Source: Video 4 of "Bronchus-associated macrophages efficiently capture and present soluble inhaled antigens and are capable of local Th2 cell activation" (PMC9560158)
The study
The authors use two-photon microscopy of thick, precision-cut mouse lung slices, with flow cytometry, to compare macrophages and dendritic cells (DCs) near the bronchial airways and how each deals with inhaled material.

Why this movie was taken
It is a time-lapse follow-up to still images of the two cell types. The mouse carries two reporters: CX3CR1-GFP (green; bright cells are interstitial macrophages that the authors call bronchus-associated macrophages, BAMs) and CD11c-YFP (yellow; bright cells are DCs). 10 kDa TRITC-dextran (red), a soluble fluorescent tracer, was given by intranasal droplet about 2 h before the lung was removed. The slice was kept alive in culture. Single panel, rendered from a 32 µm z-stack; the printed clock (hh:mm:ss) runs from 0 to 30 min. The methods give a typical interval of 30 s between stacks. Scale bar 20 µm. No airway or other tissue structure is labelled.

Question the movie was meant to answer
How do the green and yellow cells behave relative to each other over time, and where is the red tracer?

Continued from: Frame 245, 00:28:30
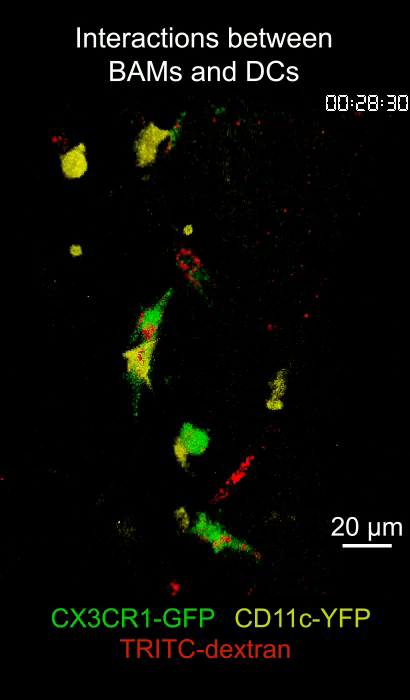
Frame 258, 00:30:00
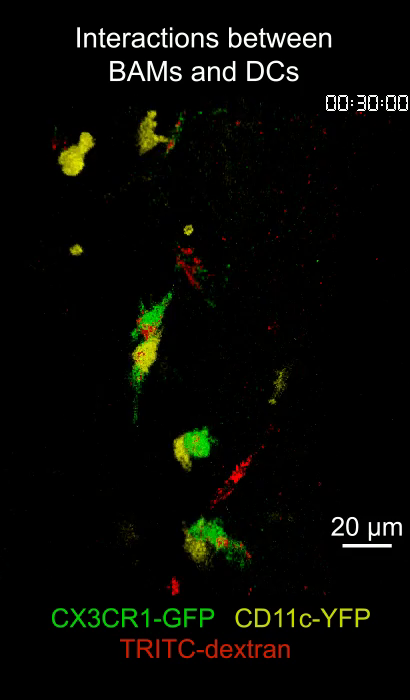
The lowest DC re-establishes a broad contact with its BAM, as expected of a cell that had only left the imaged depth, although its identity was not followed while it was out of view. It brightens and fills out by 29:00 and stretches down the BAM by 29:30. By 30:00 it is a dimmer lobe about 12 µm wide in the hollow of the BAM, which arches over it. The rounded DC, long nearly stationary, grows its bud into a blunt lobe and reaches about 20 µm in length, probably by actin-driven protrusion. The upper DC narrows but still touches the top BAM by one arm.

The large BAM's DC flattens along it by 29:00, then gathers upward, exposing the tail. The rounded BAM's DC broadens into a crescent, and the side DC fades.

Over 30 minutes, then, motile DCs repeatedly probe, leave and revisit BAMs that remodel but stay anchored. Dextran remains mainly in the BAMs, the GFP-weak cell and the reporter-negative body. These contacts could allow signalling or antigen exchange, but no tracer transfer is visible.

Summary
BAMs act as anchored, tracer-holding macrophages, while DCs crawl around them and repeatedly change contacts. At 0:00 the large BAM and a GFP-weak cell already hold most of the displayed dextran in coarse patches, probably endosomes and lysosomes, since the tracer was inhaled about two hours earlier; the other BAMs hold less. DCs reshape within 30-60 s. From 2:30 to 7:00 they also travel, probably by actin protrusion and actomyosin contraction: one crosses the large BAM, reaches its tail by 6:30, and climbs back by 15:30 and again by 23:00. It is still there at 30:00.

Other contacts break and re-form. The two upper DCs fade by 12:30; an upper DC, perhaps one of them, meets the top BAM by 20:30 and holds it by one arm at 28:30-30:00. The lowest DC disappears by 3:30, a DC is back in its place from 9:00, is lost again by 26:00 and lies under the BAM at 30:00. The BAMs stay put but remodel: one rounds up by 2:30, forms a brief ring-shaped structure (10:30-11:00) and repeatedly spreads across its DC (8:30-9:00, 15:30, 19:30).

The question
Partly answered. DC motility and BAM anchoring are clear: compare 0:00, 7:00, 15:30, 23:00 and 30:00, where the large BAM's body shifts by no more than about 2-3 µm as its DC moves along it. Another movie of the study, in naive lung beside an airway, shows the same contrast over 22 min. Contacts are repeated and some last many minutes, but a 32 µm projection cannot prove that membranes touch or that the contacts carry signals.

Most cell-associated dextran lies in BAMs, a GFP-weak cell and a reporter-negative body, with another reporter-poor patch and scattered specks elsewhere. DCs standing clear of BAMs show essentially no dextran, although dextran shows readily through the DC lying over the large BAM. At 23:00 and 30:00 it lies within that DC's outline, so small-scale transfer or uptake cannot be excluded. Displayed dextran and GFP fall over the movie, from bleaching or a change in depth, so late losses are not evidence of clearance. With few cells, one slice and no airway label, the movie does not establish function or a general rule.

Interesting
1. BAMs form brief, dark-centred GFP rings (10:30-11:00; 15:30, filled by 16:00). These could be macropinocytic cups or vacuoles. The rings are clear, their nature uncertain. Test with a membrane dye, fresh tracer of another colour and a macropinocytosis inhibitor such as EIPA.

2. One DC patrols the same macrophage for 30 minutes. This could reflect adhesion, local chemokine or simply confined space. I am fairly sure of the association, unsure of attraction. Contacts between one interstitial macrophage subset and CD103+ DCs are common around mouse airways in fixed tissue (PMC5964136). Test by 3D tracking against randomised cell positions, then by integrin or chemokine-receptor blockade or BAM depletion.

3. A reporter-negative, dextran-loaded body, faint from the first minutes, lengthens from about 9 µm at 7:00 to 22 µm at 30:00. It could be a CX3CR1-low macrophage, another endocytic or stromal cell, or tracer in a tissue space. A motionless YFP speck brightens over the same period, so slow drift in depth may explain much of the lengthening; identity is unknown. Test with a deeper stack and by staining the same slice afterwards for macrophage (CD206, LYVE1), lymphatic and fibroblast markers.

